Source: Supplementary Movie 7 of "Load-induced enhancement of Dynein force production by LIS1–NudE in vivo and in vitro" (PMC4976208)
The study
The authors hold single lipid droplets in living COS1 cells with a fixed laser trap, as a controlled obstacle, and measure how the microtubule motors (kinesin-1 towards plus ends, dynein towards minus ends) pull against it. They also test the roles of dynein regulators.

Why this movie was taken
It is one of a set of example recordings of trapped droplets in COS1 cells; no knockdown is mentioned for it. It is a single grey panel of label-free differential interference contrast (DIC), with no fluorescent marker; droplets show a bright side and a dark side. Microtubules in these cells are mostly radial, with plus ends towards the periphery; the printed words "Plus Ends" presumably mark that side. The laser is not visible, and the exact trap position is not given for this movie. The printed clock runs from 00:06:36.40 to 00:07:03.17, about 27 s over 200 frames (about 0.13 s apart, if evenly spaced). Scale bar 1 µm.

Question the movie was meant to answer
How does a motor-driven droplet behave over time while a fixed optical trap opposes its movement?

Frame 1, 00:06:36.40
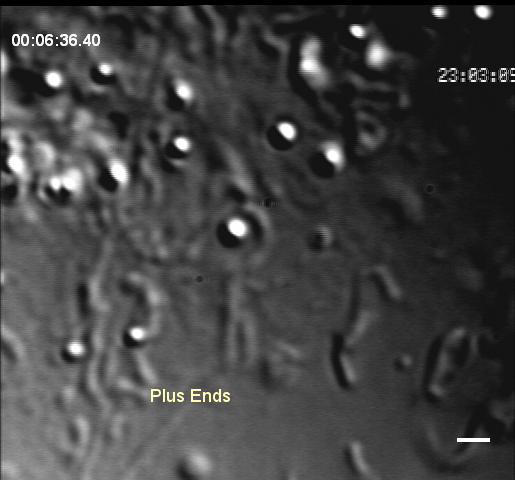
This is the cytoplasm of a living COS1 cell, where lipid droplets, stores of neutral fat under a phospholipid monolayer, travel along microtubules. Kinesin-1 pulls a droplet towards the plus ends and dynein pulls it back towards the minus ends, usually near the cell centre. Both motors can sit on one droplet, so its net movement depends on which are engaged and how well they hold under load. The trap works on the droplet itself: the lipid refracts light more strongly than cytosol, which also gives it such strong DIC contrast, so the laser acts like a spring that pulls harder the further the motors drag the droplet from its centre.

At this moment, many droplets of roughly 0.5 to 1 µm are scattered through the cell. Most lie in the thicker, organelle-crowded cytoplasm away from the plus-end label, and two smaller ones lie nearer the plus-end side. Long, thin organelles, probably mitochondria, run mostly towards the plus-end side, which fits tracks lying along that axis; the microtubules themselves are not resolved. One frame cannot show which droplet is trapped or which motors are pulling. A droplet under load should reveal itself by moving out and returning repeatedly around one fixed point.

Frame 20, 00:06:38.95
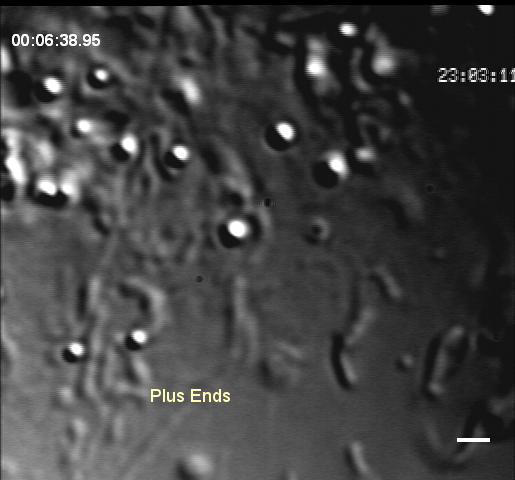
One droplet in the crowded cytoplasm makes a run away from the plus-end side, most likely pulled by dynein. It covers about 0.8 µm, starting at close to 1 µm/s and slowing almost to a stop within about 1.5 s. Several neighbouring droplets drift 0.2–0.3 µm the opposite way, so bulk movement of the cytoplasm does not explain this run. The slowing could come from the motors letting go, from crowding, or from a rising load. Without a return, the trap cannot be assumed to be the cause.

The large droplet between the crowded region and the plus-end side holds its position to within a few hundredths of a micrometre. It is a candidate for the trapped droplet with little net motor pull, but an untrapped droplet with idle or balanced motors would look the same. Two other droplets become distinct while one blurs, probably because they move in depth through the focal plane.

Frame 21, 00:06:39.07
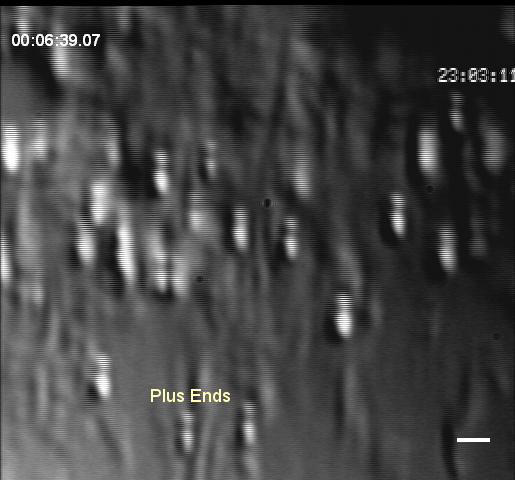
The motors did not cause this change: the whole cell was carried about 4 µm in 0.12 s, probably because the operator moved the stage to bring a chosen droplet to the fixed trap. The droplets keep their spacing as they shift together, while specks in the optics stay put. The implied speed, roughly 35 µm/s, is far above the 1 µm/s or so at which kinesin-1 and dynein usually haul droplets in cells. Because the cell moved during the exposure, the droplets look doubled and stretched, so small motor-driven steps cannot be read here.

The shift does test for trapping, since a droplet held firmly by a stationary laser should lag behind its neighbours. None visibly does. The large, steady droplet suggested earlier as the trapped one travels with the rest, so its stillness was probably not due to a firm hold by the trap. The laser could be off, not yet on a droplet, or too weak to hold one through so fast a move.

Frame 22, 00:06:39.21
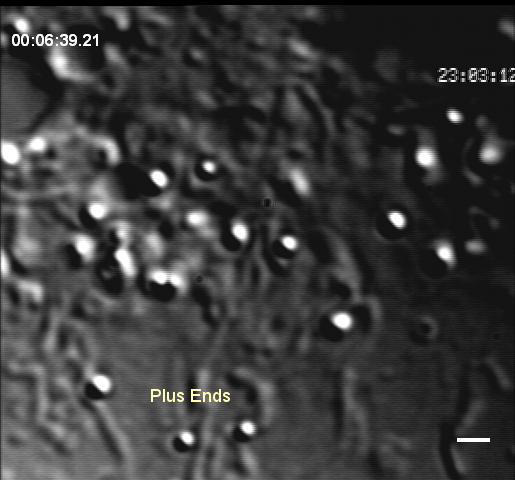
The cell has come to rest after the stage move, and the motors have added almost nothing to droplet positions over this 0.14 s. The sharp droplets now sit within about 0.1 µm of the leading ends of their earlier smears. That is also about as far as a motor running at 1 µm/s could carry a droplet in this time, so a single short step could not be told apart from the last of the stage movement. Droplets in the crowded cytoplasm and nearer the plus-end side keep the same arrangement, as expected if cell and coverslip moved as one.

No droplet is left behind or springs back, so there is still no sign of a firm hold by the trap. The new position does matter for what follows: if the operator has brought a chosen droplet to the laser, that droplet should now start to show restricted movement around a fixed point while its neighbours run freely. Which droplet that is cannot yet be told.

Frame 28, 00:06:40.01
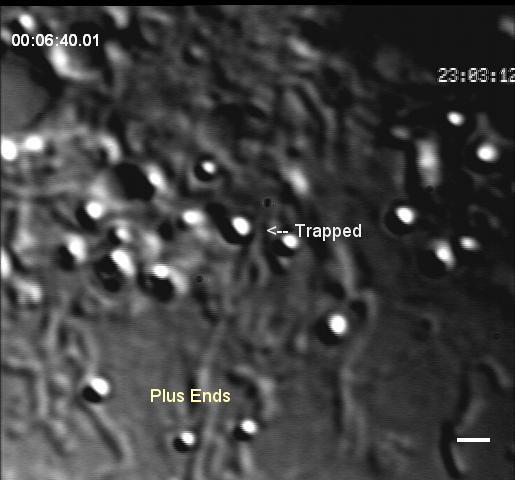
The authors now mark one droplet as trapped, at the edge of the crowded cytoplasm. It is the same droplet that ran 0.8 µm away from the plus ends before the stage move, because it keeps its place among its neighbours through the shift. The operator therefore most likely caught a droplet that dynein had just been hauling, much as the same group describes placing the trap on moving droplets with a stage in these cells (PMC6335402). This rules out the large steady droplet proposed earlier.

Most droplets first settle together by about 0.1 µm as the stage comes to rest. The marked one then stays put for about 0.3 s and, in the last 0.4 s, creeps about 0.1 µm away from the plus ends. Dynein pulling again, now against the trap, could do this, but so could the laser drawing an off-centre droplet into its focus through crowded cytoplasm. Without the trap centre or a return, the two cannot be separated.

The droplet to its plus-end side hardly moves after the settling, so local flow is a weaker explanation. Elsewhere, a droplet in the thinner region shifts about 0.2 µm, mostly sideways, while the large steady one moves slightly towards the plus ends. Such mixed directions suggest droplets respond to their own motors or local surroundings, and the trapped one's shift is not yet exceptional.

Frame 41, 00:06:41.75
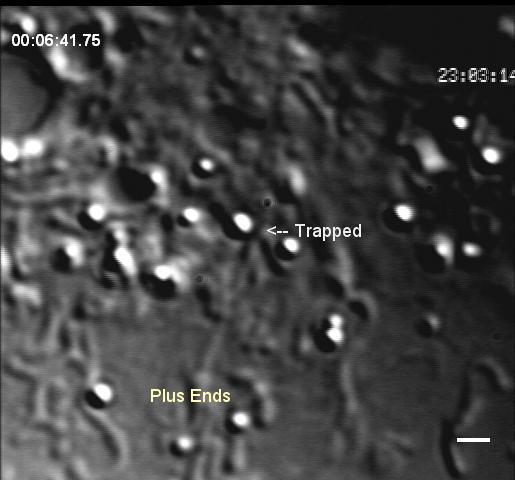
The trapped droplet stops advancing: it gains about another 0.07 µm away from the plus ends in the first 0.4 s, then holds for about 1.3 s, some 0.2 µm from where it sat just after the stage move. Dynein stalled against the trap, still gripping its track but unable to step further, would look like this, and so would a droplet that has settled into the laser focus. It has not snapped back towards the plus ends, so neither is excluded. Its plus-end neighbour moves about 0.1 µm the opposite way, so the two are not simply drifting together.

The untrapped droplets still move in mixed directions. Of the two nearest the plus-end label, one shifts about 0.3 µm, partly sideways and partly towards the minus ends, while the other moves slightly towards the plus ends.

The large, formerly steady droplet moves about 0.3 µm plus-ward, probably pulled by kinesin-1, as a smaller one becomes distinct on its minus-end side. Two overlapping or touching droplets drawing apart is likelier than one dividing. Further out, another droplet sharpens as it probably enters the focal plane.

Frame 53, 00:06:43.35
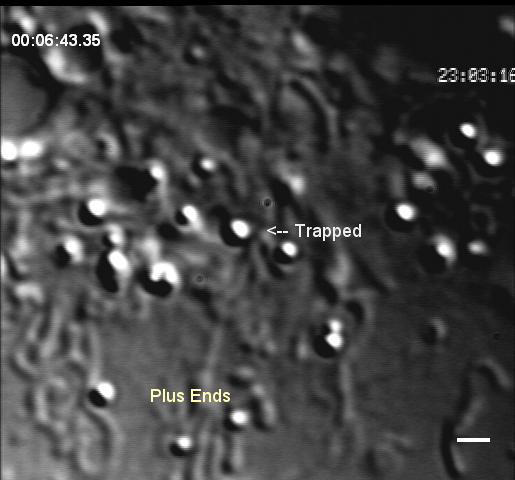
The trapped droplet loses its minus-end pull and recoils about 0.2 µm towards the plus ends, probably because dynein let go and the trap drew it back. It stays near its outer position at first, jumps within 0.3 s, then sits almost still for about 1 s. The jump is fast enough to comb the droplet's image while its neighbours stay sharp. It lands within about 0.03 µm of where the droplet sat just after the stage move, before the creep began. The creep was therefore away from that spot, which fits dynein hauling against load far better than a droplet settling into the laser focus. In these cells, droplets that fail to escape are known to fall back quickly to the trap centre (PMC6335402).

Kinesin-1 could also carry a droplet plus-ward, but the abrupt start, speed and immediate stop fit elastic recoil better. The plus-end neighbour only drifts about 0.1 µm plus-ward, more gradually, so shared flow is unlikely to explain the jump. The pause afterwards, at the same place as at first, makes this spot the likely trap centre, with little net motor pull there.

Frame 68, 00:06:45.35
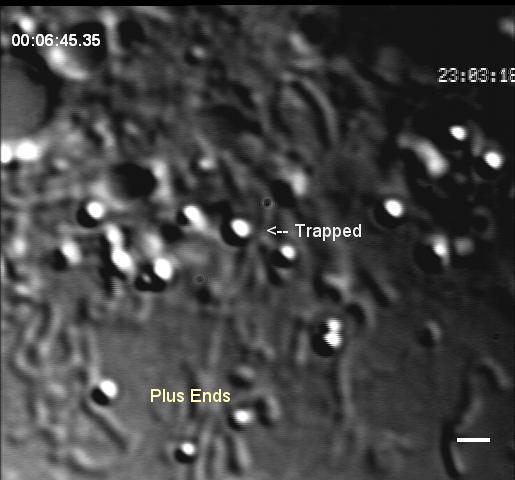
The trapped droplet stays parked for the whole 2 s, within about 0.05 µm of where its recoil ended, so it has now rested for about 3 s. This supports that spot lying near the trap centre. A spring-like trap hardly resists movement near its centre, so it should not prevent a new run from starting. Probably no motor team is engaged, or kinesin-1 and dynein cancel out; DIC cannot separate these.

Transport elsewhere has not stopped. A droplet in the thinner region travels about 0.4 µm, mostly across the plus-end axis, and about half of that comes in the last 0.7 s. Two others near it shift 0.3–0.4 µm the same way, but one beside them hardly moves, so local flow is possible but would have to be patchy. Near the plus-end label, one droplet advances about 0.2 µm plus-ward. In the crowded cytoplasm, one merged droplet image resolves into a large and a small droplet, probably overlapping neighbours shifting apart.

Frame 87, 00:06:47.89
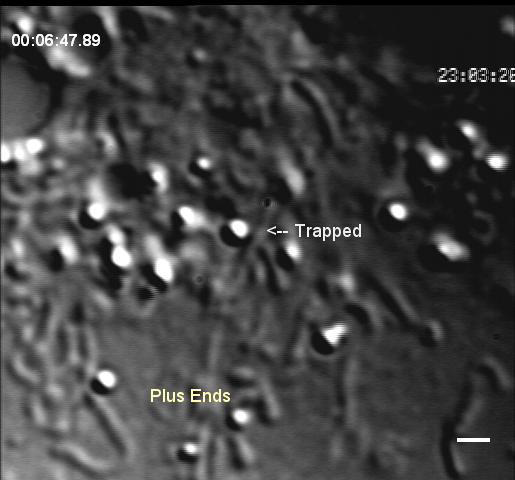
The trapped droplet gets no net pull from its motors: it stays within about 0.05 µm of its resting place for another 2.5 s, or roughly 5.5 s since the recoil. The longer rest strengthens the case that this spot is near the trap centre, but idle motors, balanced motors or a passive tether would look alike.

Its surroundings remain active. Its plus-end neighbour shifts about 0.15 µm, and a droplet near the plus-end label creeps 0.3 µm minus-ward, too slowly for a smooth, unhindered dynein run. In the thinner cytoplasm, a faint droplet closes on a larger one over about 1 s, then stays beside it; this could be contact or overlap in depth, and does not show fusion.

The small droplet seen earlier beside the large one swings partly around it instead of drawing away, so the two may be attached. A thin organelle, probably a mitochondrion, brings its tip about 0.6 µm further plus-ward in the last 1.5 s, by kinesin-driven extension or by tilting into focus. It stops at a small rounded body, probably a droplet or vesicle, that has lain there alone since the start of the movie, so the two meet or overlap.

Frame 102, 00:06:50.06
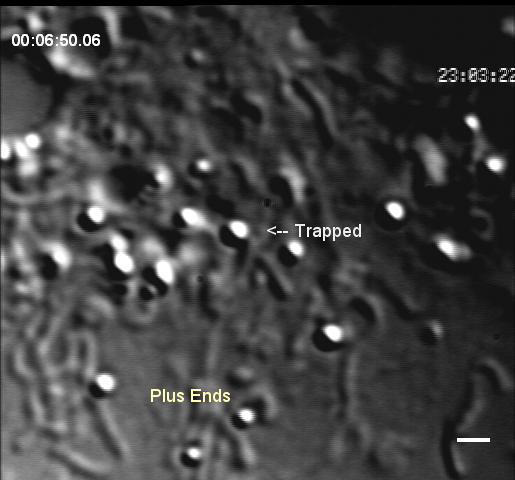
The trapped droplet still gets no net pull from its motors. It stays within about 0.05 µm of its resting place, extending the pause since its recoil to roughly 7.5 s. Several droplets in the adjoining crowded cytoplasm meanwhile creep 0.1–0.25 µm, mostly plus-ward, and its plus-end neighbour shifts about 0.13 µm, partly minus-ward. The trap may be holding the droplet against such small disturbances, but idle or balanced motors remain possible.

Untrapped droplets make no long runs either. In the thinner cytoplasm, one moves about 0.3 µm away from the plus ends while a droplet beside it blurs, probably by leaving the focal plane. The small partner of the large droplet is lost from view within 0.3 s, and a faint shoulder later shows on that side. It probably moved in depth; fusion is not shown.

A narrow gap reopens between the presumed mitochondrial tip and the rounded body it had reached, so they had probably only touched or overlapped in depth.

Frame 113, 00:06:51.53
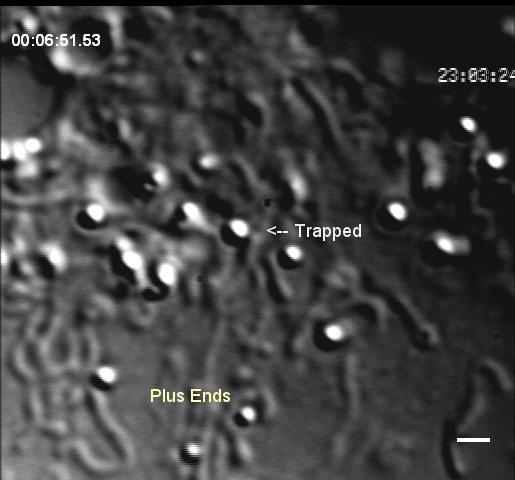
The trapped droplet is briefly pulled or pushed towards the plus ends and then drawn back by the trap. It slips about 0.09 µm plus-ward over roughly 0.6 s, then returns most of the way within a single frame (about 0.13 s), fast enough to comb its image while its neighbours stay sharp. It ends within about 0.02 µm of its resting place, about 9 s after the first recoil. A weak kinesin-1 pull that lets go would do this. A push from the surrounding cytoplasm is also possible, because the plus-end neighbour drifts plus-ward by a similar distance at the same time. That neighbour does not come back, however, so the quick return is probably the trap's own restoring force. The droplet has now recoiled to the same spot from both sides, which strengthens the case that this is the trap centre.

In the crowded cytoplasm, two touching or overlapping droplets shift together 0.2–0.3 µm across the plus-end axis, narrowing the gap to another droplet that moves much less. They may be attached, or pushed by an organelle sliding past; that sideways path is poor evidence for a run on a radial track. Near the plus-end label, one droplet moves about 0.2 µm minus-ward, mostly in the last half second, which fits a short dynein pull.

The gap before the rounded body closes within about 1 s, as the mitochondrial tip reaches or overlaps it again.

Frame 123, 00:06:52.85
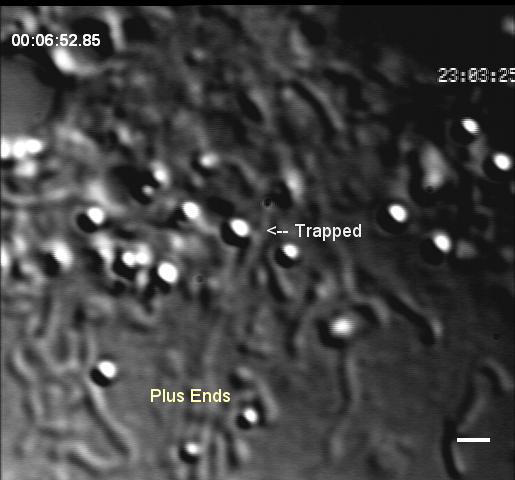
The trapped droplet gets no net motor pull: it stays within about 0.05 µm of its resting place, over 10 s after its first recoil, while its plus-end neighbour shifts about 0.1 µm.

A droplet near the plus-end label continues its minus-ward movement by about 0.3 µm, mostly in one fast step at a dynein-like speed. It holds for about 0.4 s, then gives back roughly half, perhaps as kinesin-1 takes over or a stretched attachment relaxes. Since this unmarked droplet also reverses, reversal alone does not identify the trap. The trapped droplet's recoils are better supported by their speed and by ending at the same spot.

In the thinner cytoplasm, a faint body, probably an out-of-focus droplet, separates from its larger neighbour within about 0.7 s, so that contact was not fusion. The large droplet shifts 0.3 µm, partly minus-ward, and blurs as it probably changes depth. In the crowded cytoplasm, one image becomes two bright spots, likelier overlapping droplets rearranging than one dividing.

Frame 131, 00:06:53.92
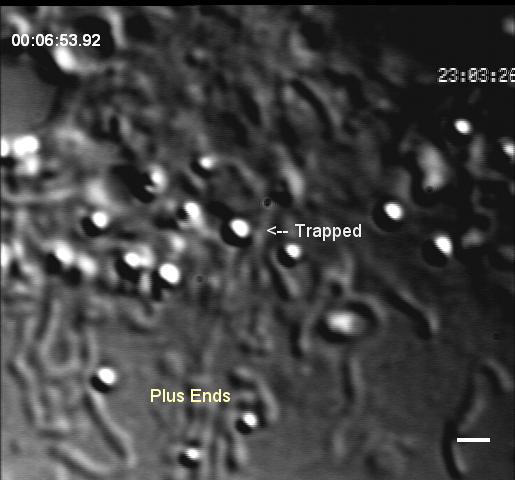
The trapped droplet still gets no net pull from its motors, staying within about 0.05 µm of its resting place more than 11 s after the recoil. Transport close by continues, so the pause does not reflect a general arrest. In the crowded cytoplasm, a droplet leaves the side of a close pair and travels about 0.7 µm in 1 s, ending beside another droplet. Its path is partly plus-ward and partly sideways, so kinesin-1 on an oblique track is plausible. Its image also changes from elongated to compact, so some of the shift may be movement in depth.

Three droplets on the plus-end side move 0.1–0.2 µm plus-ward, one having just reversed a minus-ward run. Such similar small shifts could be local drift as well as kinesin-1. In the thinner region, two droplets separate: one moves about 0.4 µm, largely minus-ward, the other 0.25 µm sideways. The large droplet's image lengthens, perhaps as its small partner returns to focus.

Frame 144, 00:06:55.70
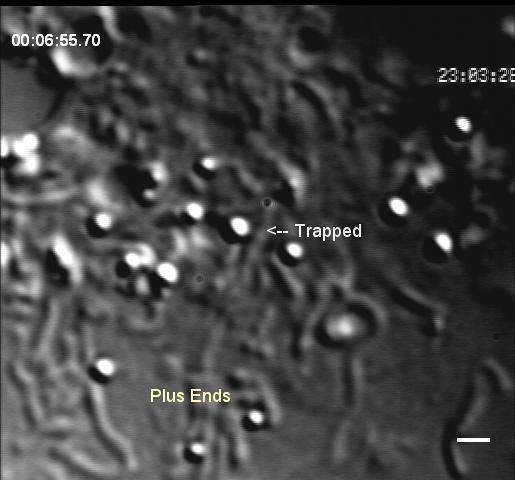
The trapped droplet begins to leave its resting place, very slowly: over these 1.8 s it creeps about 0.05 µm away from the plus ends and ends about 0.07 µm from where it had rested, roughly 13.5 s after the first recoil. The creep is small but runs steadily one way. Dynein may be engaging again, although so small a shift could also be local drift. Its two nearest neighbours shift slightly sideways, by less than 0.1 µm, and hardly move minus-ward, which weakens drift as the cause.

Near the plus-end label, one droplet moves about 0.25 µm minus-ward, mostly in about half a second early on, then creeps. Dynein pulling briefly against drag would fit. Two others nearby that had moved plus-ward now shift about 0.2 µm sideways or obliquely minus-ward, so local drift may contribute.

In the crowded cytoplasm, two neighbouring droplets draw together over about 1 s until their images join into one elongated shape. Fused fluid droplets usually round up quickly, so contact or overlap is likelier than fusion. The large droplet's elongated image becomes rounder and dimmer late on, probably because it or its small partner changes depth.

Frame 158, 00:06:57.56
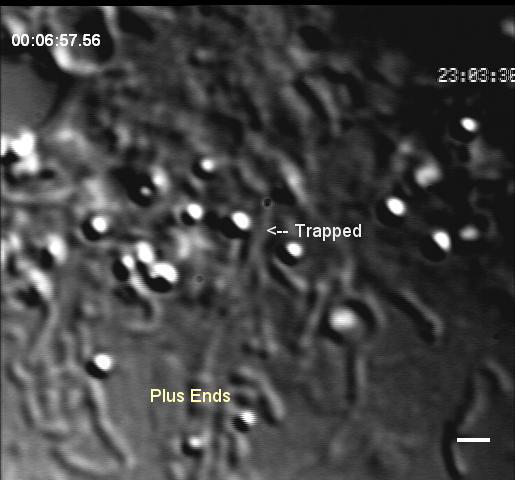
The trapped droplet's slow creep grows into a clear pull away from the plus ends, most likely by dynein. It moves about 0.17 µm in this interval, gradually at first and a little faster in the last 0.3 s, and ends about 0.25 µm from its resting place. That is slightly further than the 0.2 µm at which it let go the first time, and here it keeps its hold. Its two nearest neighbours stay almost still, so local flow is an unlikely cause. The slow pace resembles the creep before the earlier recoil and fits dynein hauling against rising trap load, though crowding could also slow it.

Untrapped droplets also edge minus-ward: the large one and two nearer the periphery shift 0.15–0.2 µm, while another near the plus-end label moves about 0.25 µm sideways.

In the crowded cytoplasm, one elongated image resolves into two spots within about 0.7 s, and the outer part then shifts and stretches. If this is the pair that joined earlier, they had touched or overlapped, not fused.

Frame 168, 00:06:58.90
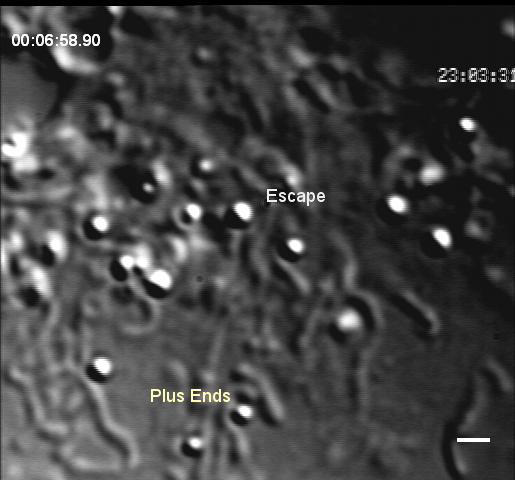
The motors now carry the trapped droplet out of the trap's hold, and the authors mark it as an escape. The movement is away from the plus ends, so dynein is the likely motor. The droplet holds its strained position for about 0.4 s, then moves roughly 0.3 µm further and speeds up to nearly 0.5 µm/s. It ends about 0.55 µm from its resting place, well beyond the 0.2 µm from which it recoiled earlier.

This speeding up supports dynein hauling against the trap. A laser trap pulls less strongly once a droplet passes its edge, so the load may have fallen; more dyneins may also have engaged. DIC cannot separate these.

Flow is a poor explanation: one close neighbour barely moves, the plus-end neighbour shifts only 0.1 µm, and a droplet in the crowded cluster moves about 0.25 µm mainly plus-ward, mostly late on. Near the plus-end label, another droplet moves about 0.2 µm mainly minus-ward, so dynein is probably active there too.

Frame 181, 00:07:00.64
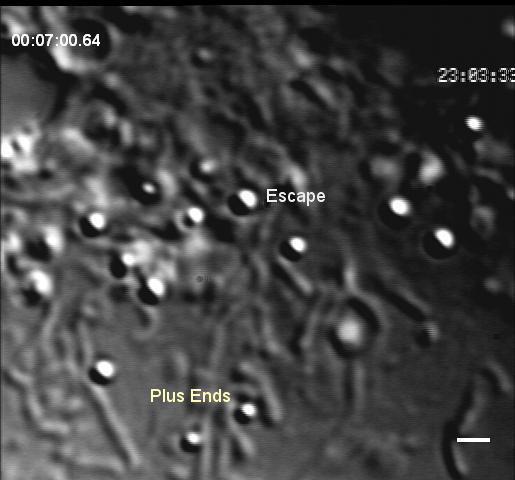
The escaped droplet keeps going away from the plus ends, most likely still hauled by dynein. It adds about 0.4 µm and ends roughly 0.95 µm from its resting place. Nearly half of that comes in the first 0.3 s, at about 0.6–0.7 µm/s; it then creeps for almost 1 s, takes a quicker step of about 0.1 µm and stops. It never slips back to its resting place, unlike after the earlier excursion, so the trap has probably lost its effective hold. The slowing is therefore likelier to reflect crowding or fewer engaged motors than rising trap load. Its two nearest neighbours shift only about 0.1 µm, one of them plus-ward, so flow does not carry it.

Elsewhere, the large droplet moves about 0.3 µm plus-ward while changing focus. A wavy thin organelle, probably a mitochondrion, straightens within about 1 s, perhaps pulled taut by motors. The tip of another is again set apart by a narrow gap from the rounded body beside it; since that body was there before the tip arrived, this is not the organelle dividing.

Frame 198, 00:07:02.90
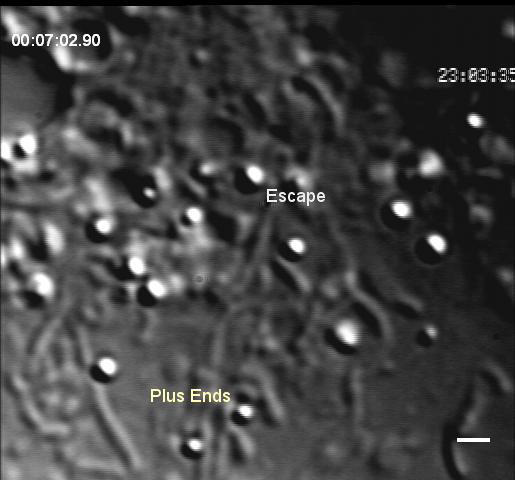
Dynein, the likely motor, now moves the escaped droplet in its longest run yet. The droplet travels about 0.75 µm further from the plus ends in 2.3 s, ending roughly 1.7 µm from its resting place. The brief stop was only a pause: movement resumes at about 0.3–0.5 µm/s, without obvious recoil, then eases to about 0.2 µm/s. So far from the resting spot, the trap probably exerts little force, so this slowing likelier reflects crowding or fewer engaged dyneins. Its nearest neighbours shift less than 0.1 µm, or slightly plus-ward, ruling out a shared flow.

Other droplets move differently. One in the crowded cluster shifts about 0.3 µm obliquely plus-ward, closing on its neighbour without visible fusion, and one near the plus-end label moves about 0.2 µm plus-ward, perhaps by kinesin-1. The large droplet sharpens as it changes focus.

The gap between the presumed mitochondrial tip and the rounded body widens, as the tip retracts or leaves focus. The body now has a droplet's crisp bright and dark sides, so it is probably a small lipid droplet.

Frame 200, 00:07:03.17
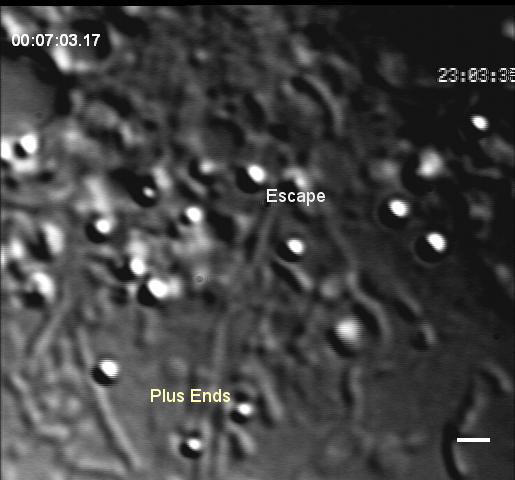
The escaped droplet does not return to the trap in these last 0.27 s, so the laser has probably lost any useful grip. It shifts by less than 0.1 µm, mostly across the plus-end axis, which is too little to tell continuing dynein transport from a pause or jitter. The movie therefore ends with the droplet free, but does not show how the run ends.

Other droplets still move independently: the one at the far thin edge shifts about 0.15 µm, mostly sideways and mostly in the first half of the interval, while one beside the plus-end label slips about 0.1 µm, mainly plus-ward. Either could be a brief motor pull or a local push. The large droplet blurs again, probably changing depth.

The rounded body near the mitochondrial tip loses its crisp bright side, probably as it shifts in depth, but remains separated from the thin organelle by a gap, so the two are still likelier neighbours than one structure.

